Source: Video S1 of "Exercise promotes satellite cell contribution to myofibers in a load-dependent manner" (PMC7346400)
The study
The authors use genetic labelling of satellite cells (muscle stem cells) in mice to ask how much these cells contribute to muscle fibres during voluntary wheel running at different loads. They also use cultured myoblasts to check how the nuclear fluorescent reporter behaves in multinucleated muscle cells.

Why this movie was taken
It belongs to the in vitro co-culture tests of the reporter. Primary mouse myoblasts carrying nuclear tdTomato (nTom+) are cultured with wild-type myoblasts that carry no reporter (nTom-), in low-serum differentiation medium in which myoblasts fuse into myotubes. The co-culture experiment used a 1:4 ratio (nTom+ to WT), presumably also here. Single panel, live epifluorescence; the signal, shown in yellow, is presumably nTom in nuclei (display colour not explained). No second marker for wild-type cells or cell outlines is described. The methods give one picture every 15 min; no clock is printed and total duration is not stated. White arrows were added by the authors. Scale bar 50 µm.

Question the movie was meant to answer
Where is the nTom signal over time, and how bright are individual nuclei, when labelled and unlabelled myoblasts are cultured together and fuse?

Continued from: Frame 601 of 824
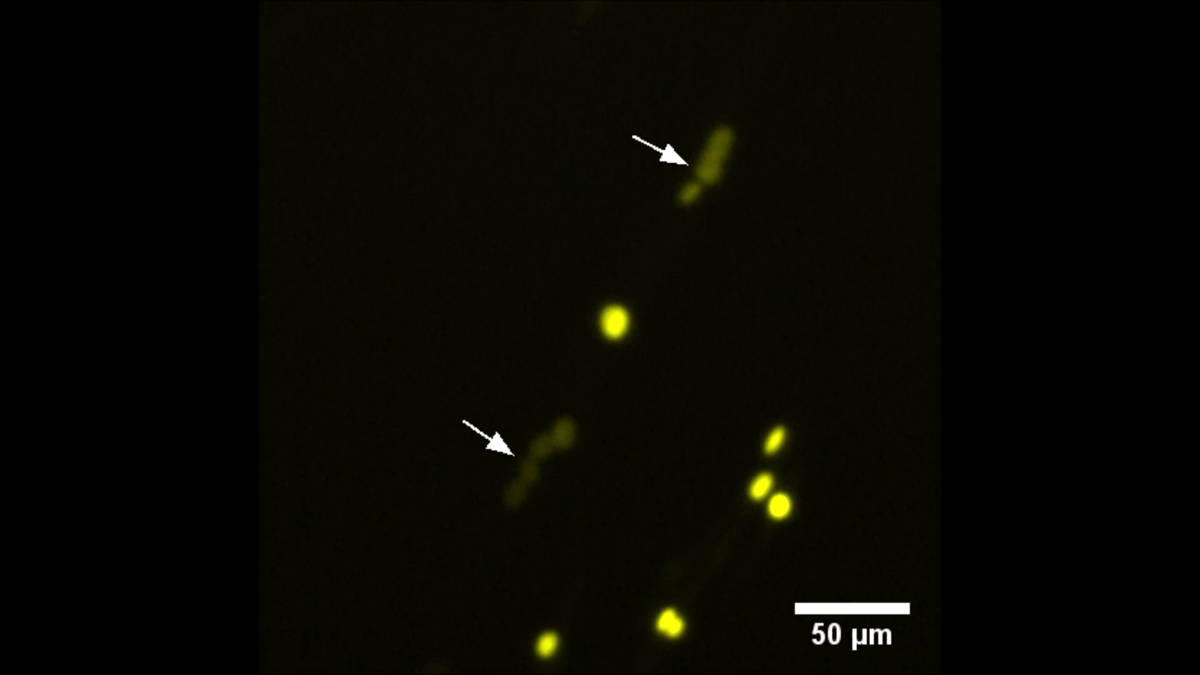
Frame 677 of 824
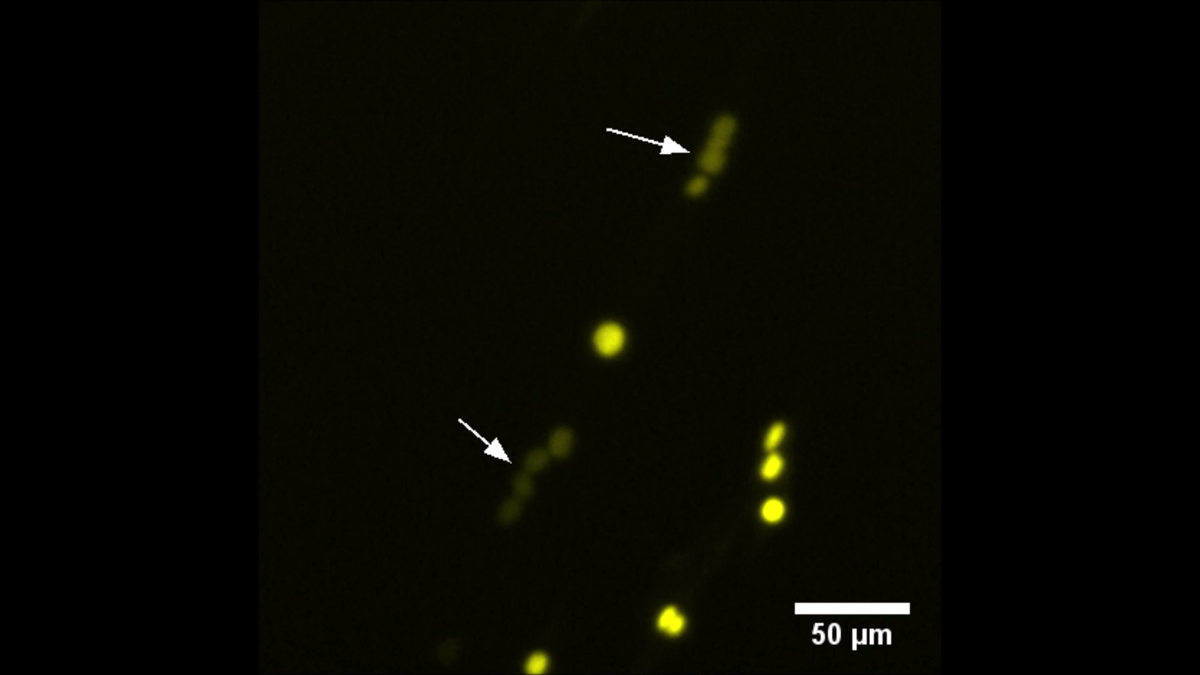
The donor nucleus is probably losing reporter or becoming diluted: its nTom falls below saturation everywhere, so uneven texture shows, continuing the shrinkage of its saturated core in the preceding pictures. The rightmost labelled nucleus stays as saturated as before, so general bleaching is unlikely. The donor is rounder but its outline is not larger, so swelling does not explain the loss; lower expression, continued export and dilution, or a change in thickness or focus could. The chain is nearly level, while the far nuclei still gain about 10–15%, so uptake is slowing and continues mainly where nTom is lowest. Even the nearest recipients remain far dimmer than the donor.

The myotube now spreads its two nuclear groups apart. The chain slides about 5 µm outward while the far nuclei move 6–9 µm the other way, lengthening the row by about 12 µm and fitting myotube elongation as well as motor-driven sliding. The donor follows the far group, widening its gap from the chain from about 65 to 75 µm.

The close approach among the labelled nuclei to the side was temporary, as the gap reopens from about 12 to 19 µm. A faint nucleus-sized disc near the lower edge, barely visible before, has brightened and may be another recipient, but its donor cannot be identified.

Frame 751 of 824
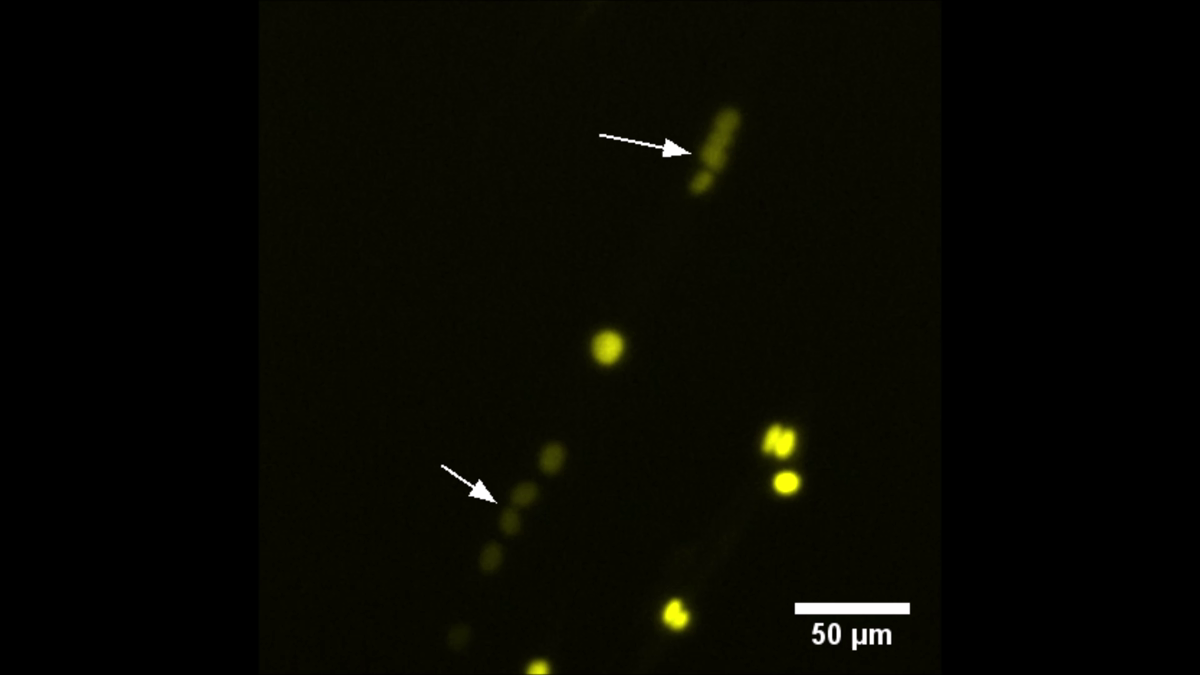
The myotube is spreading its far nuclear group outward, faster than earlier, while the donor stays near the middle. The displacement grows along the row: the donor moves only about 3 µm, the nearest recipient 8 µm, the next two 16 µm and the end nucleus about 22 µm. The opposite chain shifts nearly 4 µm the other way, so the row lengthens from about 190 to 215 µm. This graded stretch fits lengthening or extension along that arm of the myotube, though microtubule motors could also spread the nuclei.

The faint disc near the lower edge is now roughly in line with the row, and its gap to the end nucleus has narrowed from about 66 to 37 µm. It has brightened by about 40%, the largest relative gain in the row, so it is probably another wild-type recipient of the same donor, still far dimmer because it is most distant or joined last. The other recipients have almost stopped brightening. The donor loses about another tenth of its signal and is now only about 2.4 times as bright at its core as the brightest recipient.

Two of the labelled nuclei to the side move 12–14 µm together, bringing one alongside the third. The band joining them to the lowest pair holds only the same weak patches, with no recipient that brightens, so contact does not show fusion.

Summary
Low serum makes myoblasts fuse into myotubes whose nuclei share one cytoplasm. nTom is made in the cytoplasm and imported through nuclear pores, so a wild-type nucleus can take up reporter made by a labelled neighbour. The movie consists of eleven pictures, each held for about 75 frames. I give frame numbers: consecutive 15-min pictures would span about 2.5 h, but their spacing is not stated.

At frames 1–77, nTom was confined to bright nuclei and faint spindle-shaped cell bodies. By frame 151 faint signal lay on both sides of the arrowed nucleus, and by frame 227 it had resolved into nucleus-sized bodies along one line. Unlabelled nuclei had therefore probably joined its cytoplasm and begun importing its nTom. Their summed signal rose steeply, reached about 60% of its final value by frame 377 and then slowed; the chain levelled off near frame 677, while the far nuclei more than doubled after frame 377. From frame 377 to 677 they separated into two groups around the donor, and by frame 751 the row had stretched to about 215 µm, with another faint, distant nucleus in line. The donor's saturated core shrank from about frame 301 and was gone by frame 677. Other labelled cells kept moving, without a clear chain of recipients.

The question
The movie answers this partly. nTom stays overwhelmingly nuclear. After probable fusion it appears in about eight or nine previously dark nuclei around one labelled nucleus, all dimmer than that donor and generally dimmest farthest away. Frames 1 and 227 show the before and after, frame 377 the accumulation, and frame 751 the best-resolved recipients. A glowing nucleus therefore need not carry the reporter gene. Brightness separated this donor from its recipients throughout, but by frame 751 it was only about 2.4 times brighter at its core than the brightest, and those recipients nearly matched the dim presumed labelled nuclei near the upper edge earlier in the movie.

Membranes and wild-type cells are unseen, so fusion and recipient genotype are inferred; a faint band of nTom joining donor and chain from frame 377 supports shared cytoplasm. Late reporter expression in those nuclei is less likely, given their alignment and near-joint appearance. One clear case, with a saturated donor, cannot give a general brightness threshold or rate.

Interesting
1. Recipients partly converge but do not equalise with the donor or each other. The single recipient that moved beside the far group by frame 451 stayed brighter than it. Local mRNA, early capture and slow export could preserve such differences, as could unequal fusion times. Confidence: high for the inequality, low for the cause. Test: tdTomato mRNA FISH, and photobleaching single recipients to measure refilling.

2. The myotube's nuclei form two groups with the donor alone between them, then the far group spreads. Early on, nuclei slide past a nearly constant row length; late, the row itself lengthens. This suggests motor-driven positioning combined with elongation. Confidence: moderate for movement within one myotube, low for the motor. Test: a membrane label with Nesprin-1 depletion, which reduces nuclear spreading in cultured myotubes (PMC5640514).

3. The donor dims gradually, while the rightmost labelled nucleus stays saturated and the nucleus below the donor keeps a constant total nTom until it nears the edge, despite compacting and brightening at its core. Bleaching is therefore unlikely; dilution into shared cytoplasm, reduced expression or flattening could explain the loss. Confidence: high that it dims, low on why. Test: unsaturated z-stacks summing nTom per nucleus, with a nascent-transcript probe.

